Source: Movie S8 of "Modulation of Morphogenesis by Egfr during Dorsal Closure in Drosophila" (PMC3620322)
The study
During dorsal closure, the two sides of the Drosophila embryonic epidermis meet over a dorsal opening spanned by the amnioserosa, a single layer of large extra-embryonic epithelial cells. The authors lower or raise signalling by the receptor Egfr in the epidermis or amnioserosa and examine tissue shape, gene expression and cell death.

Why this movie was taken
It belongs to a set examining raised Egfr levels in the amnioserosa. A living embryo, given as stage 15, expresses Egfr-EGFP (a biologically active tagged receptor) and GFP-NLS (a nuclear marker) through two combined amnioserosa drivers, Gal4-NP3312 and Gal4-NP5328. Both markers are GFP-based and appear together in one greyscale panel. The large bright central area is taken to be the amnioserosa; signal elsewhere is not identified by the paper. Live imaging was time-lapse confocal, 20X objective, embryo in a hanging drop. The movie has 65 frames; frame interval, scale and orientation are not printed. The movie number is inferred from file order and caption.

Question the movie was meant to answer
How do the shape and extent of the amnioserosa change over time when Egfr levels are raised in it?

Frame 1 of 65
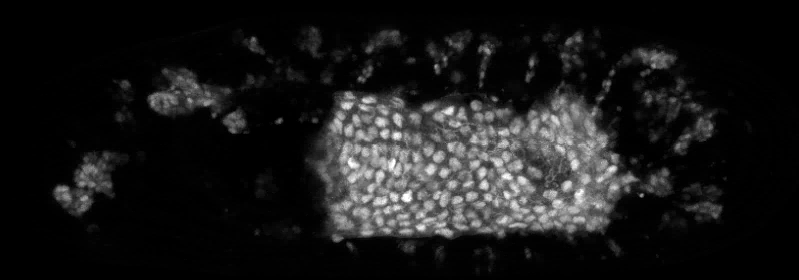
Dorsal closure depends on two tissues pulling together. The amnioserosa covers the dorsal gap, and in normal embryos its cells pulse and constrict their apices, while about a tenth drop out of the sheet by apoptosis before closure ends (PMC12402285). The surrounding epidermis contributes an actomyosin cable at its leading edge and zips together from both ends of the opening, while JNK and Dpp signalling coordinate the two sides. Egfr can promote cell survival. In the lateral epidermis it supports closure, by keeping a JNK antagonist off and so sustaining Dpp, whereas in the amnioserosa it has been reported to suppress the myosin heavy chain gene zipper (both in PMC5495517). Extra receptor in the amnioserosa might therefore keep its cells from constricting or leaving. This movie tests whether the tissue still shrinks.

Here the amnioserosa is still a broad, exposed-looking sheet. GFP-NLS marks many closely spaced nuclei, and fainter signal between them probably includes Egfr-EGFP at membranes. Nuclei along one lateral margin are flattened parallel to the edge, suggesting cells stretched or compressed there, or a sheet curving away from view. The tissue is nearly rectangular, and its blunt end probably faces the head. In the paper's wild-type movie the amnioserosa is an ellipse whose tail end is already pointed and whose head end is only briefly blunt, so the square shape here hints at delayed zippering, though the stages may not match. Near the other end, a patch has few nuclei and a filamentous texture, possibly thinned or disrupted tissue. The unlabelled epidermis must be inferred, and the outlying segmental clusters are unidentified.

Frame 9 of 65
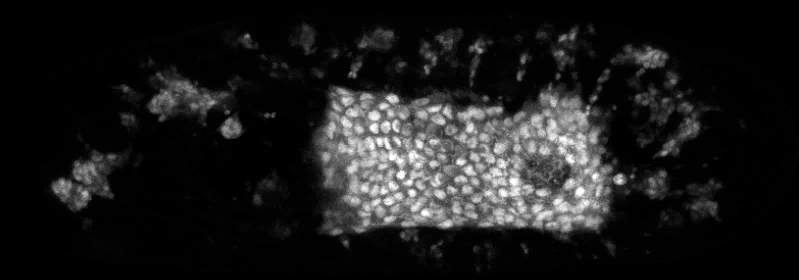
The amnioserosa is not visibly contracting as a whole over this interval. Its length and width stay about the same, and both lateral margins drift the same way, which suggests a slight shift of the embryo or sheet rather than closure. Within that stable outline the cells are active: nuclei change shape and neighbours, and some line up as compressed, narrow rows near the blunter end. This probably reflects local pulling and squeezing that does not add up to net shrinkage. One lateral margin straightens, though a notch persists.

The clearest change is the nucleus-poor patch, which becomes a rounded, darker area with a fine honeycomb, ringed by packed nuclei. My earlier suggestion of thinned or disrupted tissue now looks less likely. The honeycomb could be Egfr-EGFP on the membranes of cells whose nuclei have sunk, as in a pit where apices constrict, but a gap exposing deeper tissue would look similar. No cell can be followed leaving the sheet, and the brighter nuclei could reflect reporter build-up or a change in focus.

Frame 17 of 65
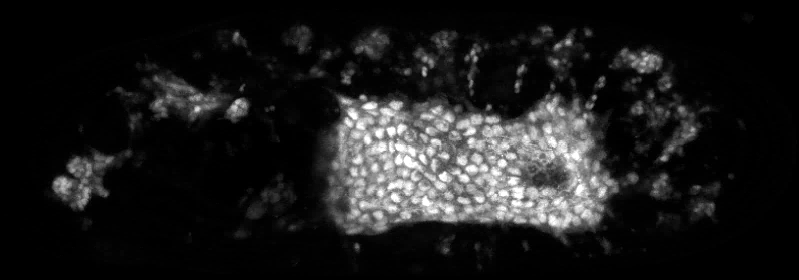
The amnioserosa is beginning to narrow, but mainly along its flanks. In the last few frames one lateral margin bows inward at mid-length, while the notch opposite smooths into a shallow arc. The two sides therefore converge slightly at a waist, instead of drifting together as before. The corners stay far apart, and one is drawn into a point, so the sheet seems held there while tension pulls the margins in. Amnioserosa contraction, the epidermal leading-edge cable or both could supply that force; the unlabelled epidermis prevents a choice. The blunt end remains broad, with no clear taper that would suggest zippering.

Inside the sheet, nuclei keep changing arrangement and end up in slanting rows, probably reflecting local compression or a shallow fold. The honeycomb patch persists and fluctuates in outline without steadily widening, which weakens the idea of a spreading tear but does not establish an invaginating pit. No cell loss can be resolved.

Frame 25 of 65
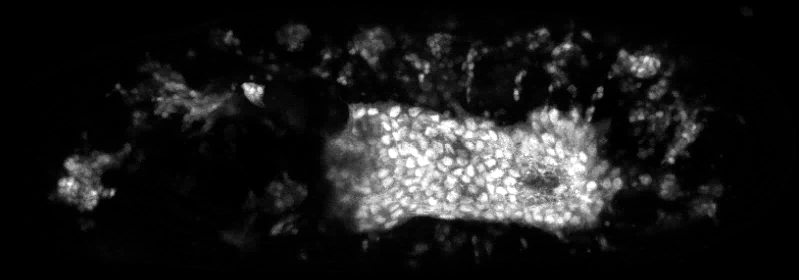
The amnioserosa is now bending or sinking at its blunt end while the whole sheet goes on narrowing. Sharp nuclei at that end give way to a dim, blurred zone, first near the pointed corner and then along nearly the whole end. Because GFP persists beyond the last sharp nuclei, these cells have probably dropped below the focal plane rather than disappeared. Most of the apparent shortening may therefore be folding, not loss of cells. Advancing epidermis could be pushing this end under, or the sheet could be buckling on its own.

The pointed corner stays put. A rounded, unlabelled structure indents the end just beside it and leaves it as a sharp spur with nuclei lined up behind, so tissue still seems held there. The waist and the half toward the blunt end each lose about 8% of their width, so the flanks keep converging although a broad sheet remains.

The honeycomb patch first stretches obliquely, then shrinks to a narrow, slit-like area with nuclei crowding its sides. This further weakens the idea of a tear and fits a closing pit, although a change in depth could look similar.

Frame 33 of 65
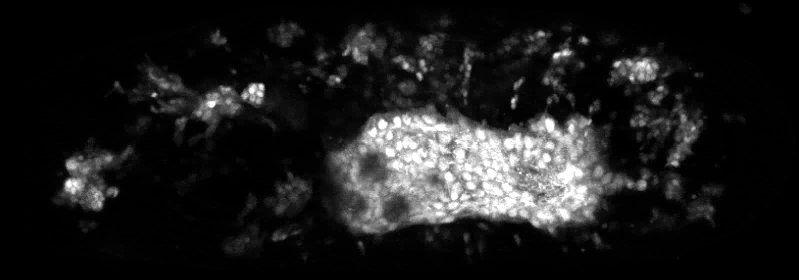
The blunt end of the amnioserosa is being reshaped into uneven relief rather than simply folding under. In the dim zone, a rounded hollow forms near one corner, then a second near the opposite corner, and by the end a third at the outer edge. GFP-bearing tissue brightens between them, and this end reaches about as far as before, which weakens my idea that epidermis was steadily pushing it beneath. The hollows are probably pits in a buckling sheet, or places where rounded unlabelled structures press against it; true gaps are not excluded. A smaller nucleus-free gap also opens within the broad half and closes again, so local dips are not confined to the end.

The pointed corner persists for about half of this interval, then within about three frames rounds into a slanting edge lined by sharp nuclei. This narrows the end on one side, perhaps through release of an attachment or pulling along that margin, but is not yet clear zippering.

The honeycomb patch becomes fainter and less distinct. Overall the sheet remains long and broad, its waist only a few percent narrower, so reshaping still outpaces net closure.

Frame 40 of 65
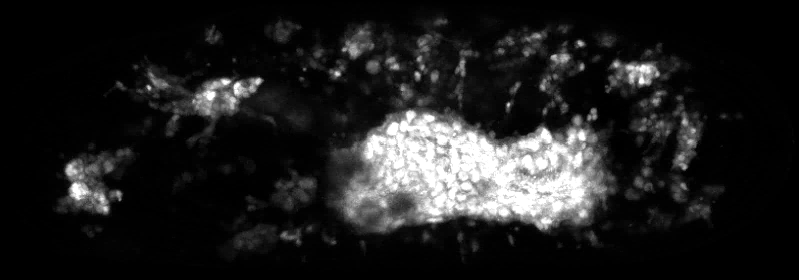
The amnioserosa is packing into a denser, narrower mass. Its length hardly changes, but the waist and the half beyond it each lose about a tenth of their width, so the flanks are still converging. The margin on one side rounds into a dome beside the notch, and sharp nuclei stop along a steeper slanting edge facing the blunt end. GFP rises steadily between nuclei, which fits tighter packing or a thicker, folded sheet. The clusters in the head brighten about as much, however, so part of the rise is probably reporter accumulation or a shared imaging effect, and it cannot be read as more Egfr-EGFP in the amnioserosa alone. Saturation now hides much of the cell detail. A transient ladder of narrow nuclei across the domed half fits local compression.

The hollow nearest the slanting edge moves outward and opens onto the margin early, leaving an indentation. The other two persist, and faint GFP inside the outer one favours sunken or indented tissue over a hole. The honeycomb patch also reappears at times, so its earlier fading was not final closure. No cells can be seen leaving; compaction without clear loss is compatible with enhanced survival, but does not demonstrate it.

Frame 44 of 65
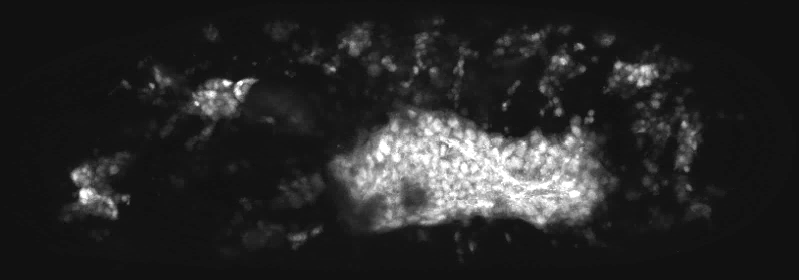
The amnioserosa is creasing along its length while its overall extent holds. A thin line of GFP appears obliquely across the domed half within two frames, then persists, running through the waist toward the honeycomb patch, where similar strands lie. It is probably a furrow in which the membranes of neighbouring cells stack up, concentrating Egfr-EGFP. Stretched cell borders under tension could look similar. Such a crease would let a sheet that keeps its cells buckle under lateral compression, but it does not show that extra receptor caused this.

At the blunt end, nuclei reappear in the dim zone beside the slanting edge, and the tissue draws out into a new point nearer the long axis than the old corner, supporting out-of-plane movement rather than cell loss there. The inner hollow persists, moving in from the margin; the outer one briefly fills, then deepens again, favouring shifting pits over fixed holes.

The sudden dimming includes the outlying clusters as the background rises, so it reflects imaging or display, not falling Egfr-EGFP.

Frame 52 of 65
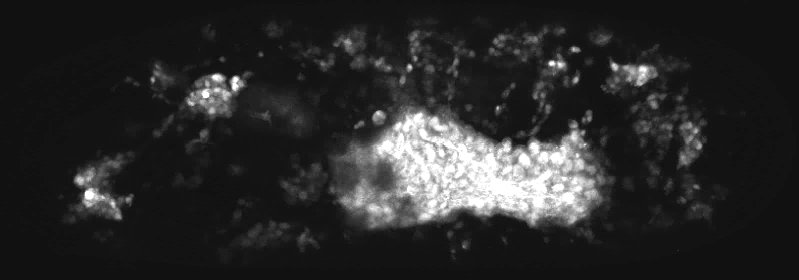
The amnioserosa is compacting around its crease, and both margins draw in slightly at the waist, while its length barely changes. The dome sharpens into a peak and the GFP line lengthens toward the waist before merging into saturated signal, which fits a deepening furrow with crowded membranes, although brightness alone cannot establish this.

At the blunt end, sharp nuclei withdraw toward the dome late in the interval, leaving dimmer tissue beyond a steeper slanting edge. The inner hollow shifts the opposite way, toward the blunt end, as an outer one fills and another appears on its waist side. Hollows that slide relative to nearby nuclei make fixed pits or holes less likely; unlabelled structures, perhaps yolk or gut, are probably pressing on the sheet, or the folds are travelling.

A GFP-bearing fragment appears beside the dome, fades, then a bright rounded body lies there. It could be an extruded amnioserosa cell or a hemocyte carrying GFP debris, but its origin cannot be traced.

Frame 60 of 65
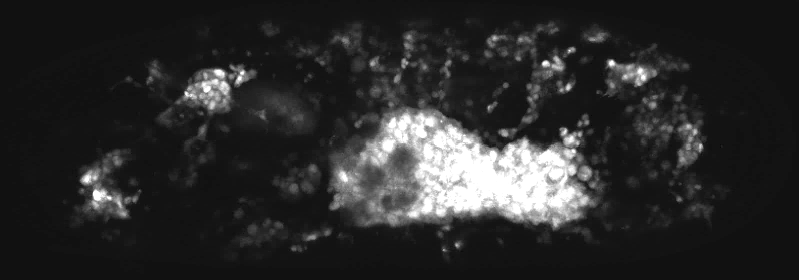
The amnioserosa still keeps its bulk, but its surface is being rearranged. At the blunt end, the main hollow wanders, first toward the waist and the concave margin, then back toward the dome's peak. A second opens at the slanting margin and becomes enclosed by GFP-bearing tissue, then smaller ones appear near the opposite margin by the end. Such reversible movement makes permanent holes still less likely; moving folds or unlabelled yolk or gut pressing from beneath remain plausible.

The oblique GFP line fades and rounded nuclei dominate the dome. The crease has therefore relaxed, left focus or been hidden by saturation. The concave margin opposite the notch partly flattens, but the margin on the notch side moves inward, so the waist still loses about 5% of its width. Lateral narrowing has slowed rather than stopped.

At the far end, large rounded GFP-bearing profiles become distinct along the margin, and a ring-like one lies within the sheet. They could be cells rounding up or loosening from the sheet, although no departure can be followed. The rounded body beside the dome breaks up or leaves focus, and only small fragments come and go there. Marked compaction persists without clear closure.

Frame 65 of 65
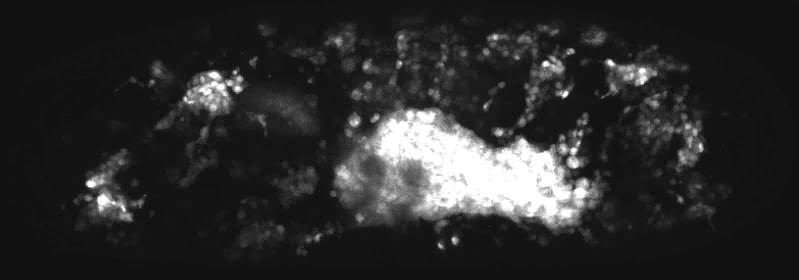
The amnioserosa ends the movie as a broad, crowded mass, without visibly completing closure. Its length and waist change little, while the blunt end keeps deforming: two hollows join into one oblique trough, which breaks into separate hollows again and then partly fills with GFP-bearing tissue. Such rapid merging and splitting argues further against fixed holes. Moving folds, or soft yolk or gut pressing from beneath, probably explain it better.

Rounded GFP-bearing bodies return beside the dome, first as a bright pair, then as a larger round body with a smaller companion. Along the far margin, several rounded bodies now stand clear of the packed sheet, with dark gaps between. Some amnioserosa cells may therefore be loosening or being shed, although hemocytes carrying GFP debris remain possible and no cell can be traced out.

Across the movie, the tissue compacts and buckles more than it disappears, losing about a third of its projected area. In the paper's wild-type movie, with GFP alone from one of these drivers, the amnioserosa loses about three quarters of its area and ends as a slender, tapered strand. The contrast supports the idea that raised Egfr keeps the tissue from forming its normal narrow shape, but it is one embryo each, unknown frame intervals prevent exact staging, and without a death marker here enhanced survival is not established.

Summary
During dorsal closure, the amnioserosa contracts and sheds cells while the surrounding epidermis pulls and zips over it. The frame interval is unknown, so times are frame numbers.

At frame 1, the Egfr-overexpressing amnioserosa is a broad, nearly rectangular sheet packed with nuclei. Its flanks bow inward by frame 17. By frame 25 the blunt end, probably facing the head, dims as cells appear to leave the focal plane, and from about frame 29 hollows form there. By frame 40 the tissue is a compact dome joined to a narrower half. An oblique GFP line, probably a furrow, crosses it around frames 42–52 and then fades. Hollows move, merge and split through frame 65.

The waist loses roughly 40% of its width, most of it between frames 9 and 40 and the rest slowly; length falls about 15%. Detectable nuclei drop from about 230 to 190 by frame 32. Just over half of that loss is at the blurred blunt end, while the middle of the sheet keeps about 85 nuclei as its area shrinks. Most cells therefore seem to remain up to then; saturation prevents later counts.

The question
With raised Egfr, the amnioserosa changes from a flat rectangle into a narrow-waisted, domed and uneven mass. Its projected area falls by about a third, mostly by frame 40. Frames 1 and 17 show early narrowing; frames 40, 52 and 65 show the slowdown and persistent bulk.

The wild-type companion movie, made with GFP and one of these drivers, behaves differently: the sheet tapers at both ends and narrows to about a quarter of its starting width, keeping most of its length and losing about three quarters of its area. A second Egfr embryo also stays broad at one end, though its other half is narrow. The movie therefore answers the question fairly well: the raised-Egfr amnioserosa does not reach the normal slender shape within the recording. True surface area is unknown, because tissue folds or sinks out of focus, and the unlabelled epidermis means I cannot tell whether the mass is exposed or covered. Single embryos, different driver sets, unknown frame intervals and no death marker leave the mechanism open: improved survival, weaker contraction or blocked closure.

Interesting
1. Hollows at the blunt end move, join and split (frames 29–65). Yolk or developing gut may be pressing on the sheet, or folds may be travelling. The wild-type sheet also dips along a transient furrow, so uneven relief alone is not an Egfr effect. I am confident they change, but unsure of their cause. Z-stacks with membrane and gut or yolk labels would distinguish these.

2. The nucleus-poor honeycomb patch (frames 1–17) narrows to a slit by frame 25, and a crease later runs toward its position. It may be a site of local apical constriction where buckling starts. Confidence is low. Myosin imaging, cell tracking and laser cuts could test this, compared with controls.

3. Outlying GFP-bearing clusters change shape, and one has branched processes at frame 40. Similar segmental rows and a head cluster appear in the wild-type movie, so many probably reflect driver expression rather than raised Egfr. Rounded bodies lie near the sheet early (frames 8–15, at the far end) and more often late (frames 51–65). They could be shed amnioserosa cells or hemocytes carrying debris. Identity is uncertain. Hemocyte and caspase reporters, plus photoconversion of the amnioserosa, would establish origin and fate.

